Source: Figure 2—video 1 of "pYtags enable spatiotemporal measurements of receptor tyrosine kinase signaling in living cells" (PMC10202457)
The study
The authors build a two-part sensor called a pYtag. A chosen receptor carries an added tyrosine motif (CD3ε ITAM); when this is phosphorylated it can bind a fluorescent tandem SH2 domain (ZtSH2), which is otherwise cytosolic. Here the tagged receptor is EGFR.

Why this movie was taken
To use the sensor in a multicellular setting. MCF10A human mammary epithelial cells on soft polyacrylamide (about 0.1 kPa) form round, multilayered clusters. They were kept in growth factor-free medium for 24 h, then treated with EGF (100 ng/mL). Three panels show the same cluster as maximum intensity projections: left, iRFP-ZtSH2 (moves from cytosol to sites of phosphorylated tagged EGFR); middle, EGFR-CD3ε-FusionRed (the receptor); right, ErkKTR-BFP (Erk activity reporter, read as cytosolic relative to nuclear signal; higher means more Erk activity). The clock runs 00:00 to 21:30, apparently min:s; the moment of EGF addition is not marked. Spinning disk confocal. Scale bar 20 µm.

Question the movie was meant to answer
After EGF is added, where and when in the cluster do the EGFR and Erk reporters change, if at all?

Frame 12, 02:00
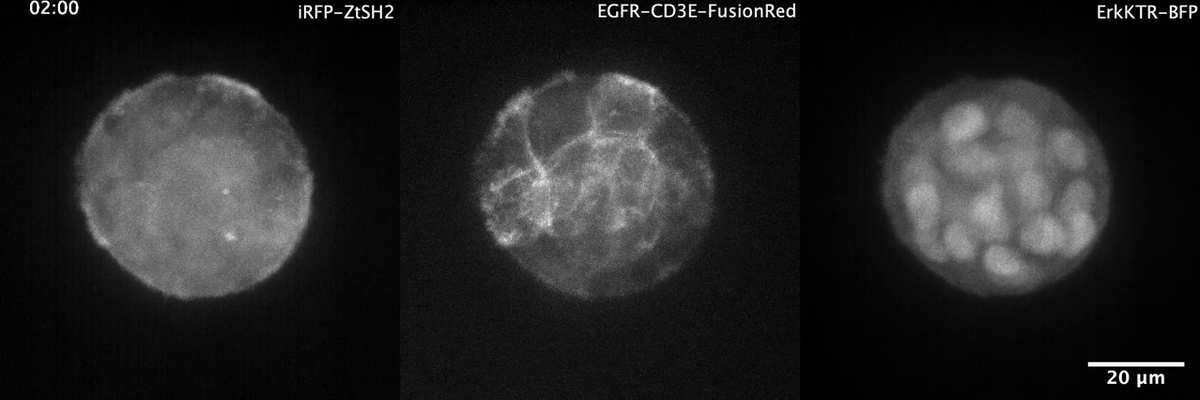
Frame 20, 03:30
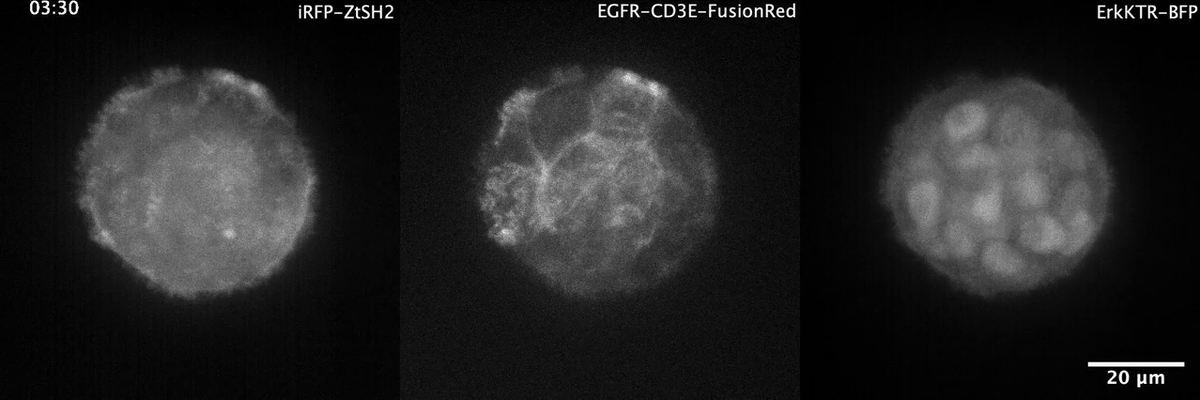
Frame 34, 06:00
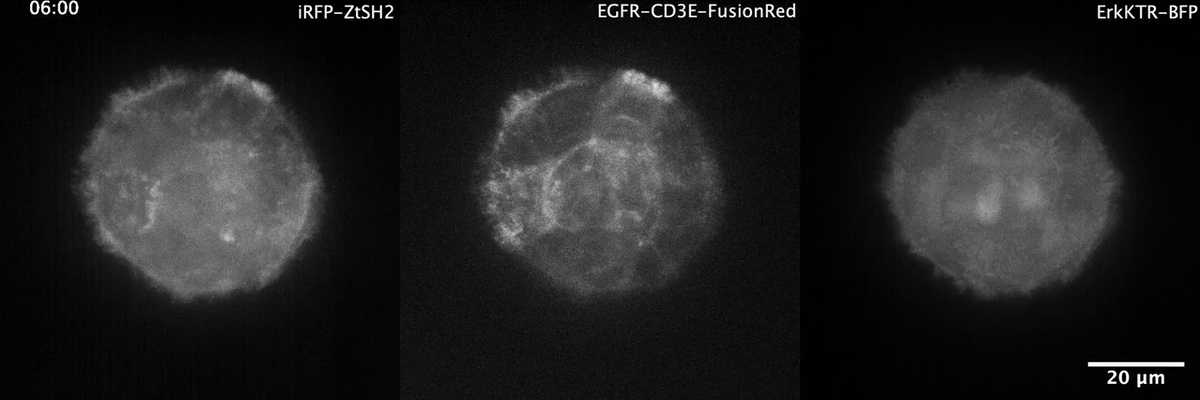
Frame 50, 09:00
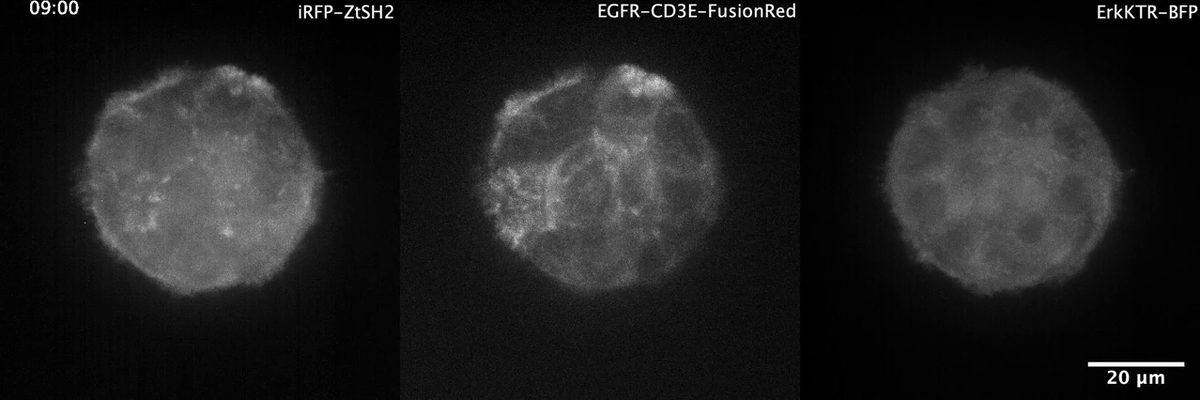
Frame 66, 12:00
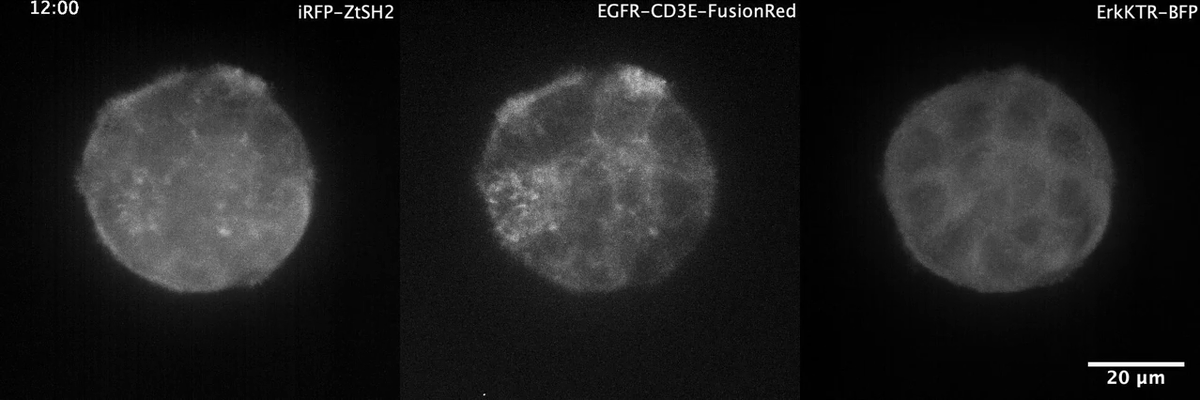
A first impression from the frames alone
Two receptor-rich cells send EGFR to opposite places: a surface cap and an inner mass. Seen: both cells begin with EGFR-CD3ε around their outlines. From about 03:00 the top cell's outline weakens on its inner sides and receptor is concentrated in a thick patch on the free surface, which lasts to the end. The left cell's receptor instead becomes granular and finally masses inward. Inference: this could be two trafficking outcomes under one stimulus, for example retention in ruffled membrane versus endocytosis, or saturation of uptake in one cell. Earlier notes describe the cap but not how it forms or why the cells differ. Folding of membrane and a focal shift could exaggerate the cap.

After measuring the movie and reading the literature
Receptor-rich cells share an early surface response to EGF
In one imaged cluster, one receptor-rich cell gathers its receptor in a lasting thick patch on its outer surface after growth factor is added, while the cell said to send receptor inward first gains surface receptor too and had its inner bright zone beforehand; whether the two cells handle the receptor differently was not tested.

What could not be tested comes first: there is no z-stack, membrane marker or surface-receptor label, and no other movie shows a cluster. Everything below concerns one cluster, two named cells and five peripheral sectors.

Seen: the top cell's cap is real (1 of 2 cells). Relative to the cluster, EGFR on its outer surface rises from 1.62 before EGF to 2.20 at 04:00 and 2.34 at the end; the patch thickens from 1.5 to over 4 um. The basal border and one side wall stay weaker, while the other side wall recovers to its starting level (1.14 to 0.74 to 1.12). The cell's projected share hardly changes (13.6 to 13.1%), which fits redistribution but, in a projection, does not prove it. In raw units the rim mean is nearly flat.

The opposite behaviour of the left cell is not confirmed. Its inner bright zone was present before EGF: 1.60 then, 1.64 at the end. Its surface band first rises, 0.89 to 1.05 at 05:00. By p90, surface EGFR rises in 5 of 5 sectors. Against a purely shared response, the left cell later falls to 0.77, and it is the only 1 of 5 sectors that ends clearly below its start.

Inferred: the movie is a maximum projection, and Fig 2F panels, apparently single sections, show the left cell with a surface patch and dark interior at 4 min. Many of its grains may therefore be surface folds seen face-on. A weak correlation with cytosolic KTR texture after 06:00 (0.12-0.22, null sd 0.07-0.08) agrees. But that correlation is absent at 03:00-05:30, when edge roughness peaks, and the cap outlasts the roughness. The grains also carry ZtSH2 (0.53-0.61), as endosomes would; the paper shows EEA1-positive EGFR/ZtSH2 puncta in other cell types. I put the shared-response reading at 55% and real divergence at 25%. Folding and focus drift may add to the cap.

The proposed refuter is met only in part: in Fig 2G the same cell's lateral EGFR peaks fall from about 110/95 to 65 yet persist at 11 min, while the apical EGFR scan rises. The cap is therefore already plotted, although the text discusses ZtSH2. Saturation in one cell was not tested.

Nearest earlier work found EGF binding at the periphery and not at contacts in EGFR-overexpressing MCF10A clusters; ruffles are known to follow EGFR activation and to take up EGFR. HEK293T cells with endogenous EGFR convert to puncta.

Verdict: cap confirmed and already in the source figure; opposite trafficking not supported. What is left as new is one difference in late persistence between two cells, cause untested.

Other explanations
(1) Real divergence, cap retention versus endocytosis, about 25%. For: left is the 1 of 5 sectors ending below pre-EGF; final mean surface bands 1.70 (top) and 0.77 (left); left grains carry ZtSH2; EEA1-positive EGFR/ZtSH2 puncta in NIH3T3 and HEK293T. Against: left inner zone unchanged from before EGF, early left surface gain, 2 cells only. The needed tests (surface EGFR label, endosome marker) were not available.
(2) Cap largely membrane folding, about 35% as a contributor (compatible with the best explanation). For: thickness over 4 um. Against: cap EGFR p90 about 1.3x pre-EGF while KTR is 0.9x at 06:00 and 0.6x at the end; but KTR bleaches, leaves nuclei and is not a membrane marker. Relative to the cluster, KTR in the cap rose from 0.72 to about 0.9, which is compatible with added thickness.
(3) z or focus drift exaggerating side-wall loss, about 30% as a contributor. For: Fig 2F planes change between 0 and 4 min; left side wall recovers to 1.12. Against: Fig 2G lateral peaks also fall, about 110/95 to 65.
(4) Saturated uptake in the top cell, about 10%. Projected shares, 13.6% and 11.4%, come from sectors of different size, so they are weak evidence of similar receptor amounts; no uptake test.
(5) Bleaching or the 01:00 bright frame as sole cause: rejected by normalisation and persistence.

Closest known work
Nearest: PMC10202457 (source, opened): same cell, apical EGFR rise plotted; what is left is only the different late persistence in 1 top versus 1 left cell.
PMC8756379 Farahani (opened): in EGFR-FusionRed MCF10A clusters on soft gel, EGF binds at the periphery and not at cell contacts, and overexpression increases ligand internalisation. Same system; fixed binding assay, and no per-cell cap over time in the passages read.
PMC11507850 (opened): review; EGFR signalling drives ruffles, and dorsal ruffles mediate EGFR internalisation (citing Orth et al., not read). Same principle, other cells.
PMC5741375 and PMC12052438: abstracts only; EGFR trafficking in tumours, and apical EGFR in MDCK under TNF.

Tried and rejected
Raw intensity over time: confounded by the 01:00 flash and bleaching. Raw mean 0-20 px rim of the top cell: nearly flat (89 to 97), so the cap is a local concentration and thickening more than a large gain. Left-cell EGFR texture amplitude: flat at 0.10-0.11, fails to detect granularity plain by eye, so not used as a negative. Cap EGFR-KTR texture: within null (sd about 0.2), uninformative. Frame-to-frame persistence: left 0.63-0.80, cap 0.61-0.88, does not separate ruffles from endosomes. Not run: left-cell-only edge roughness; puncta tracking.

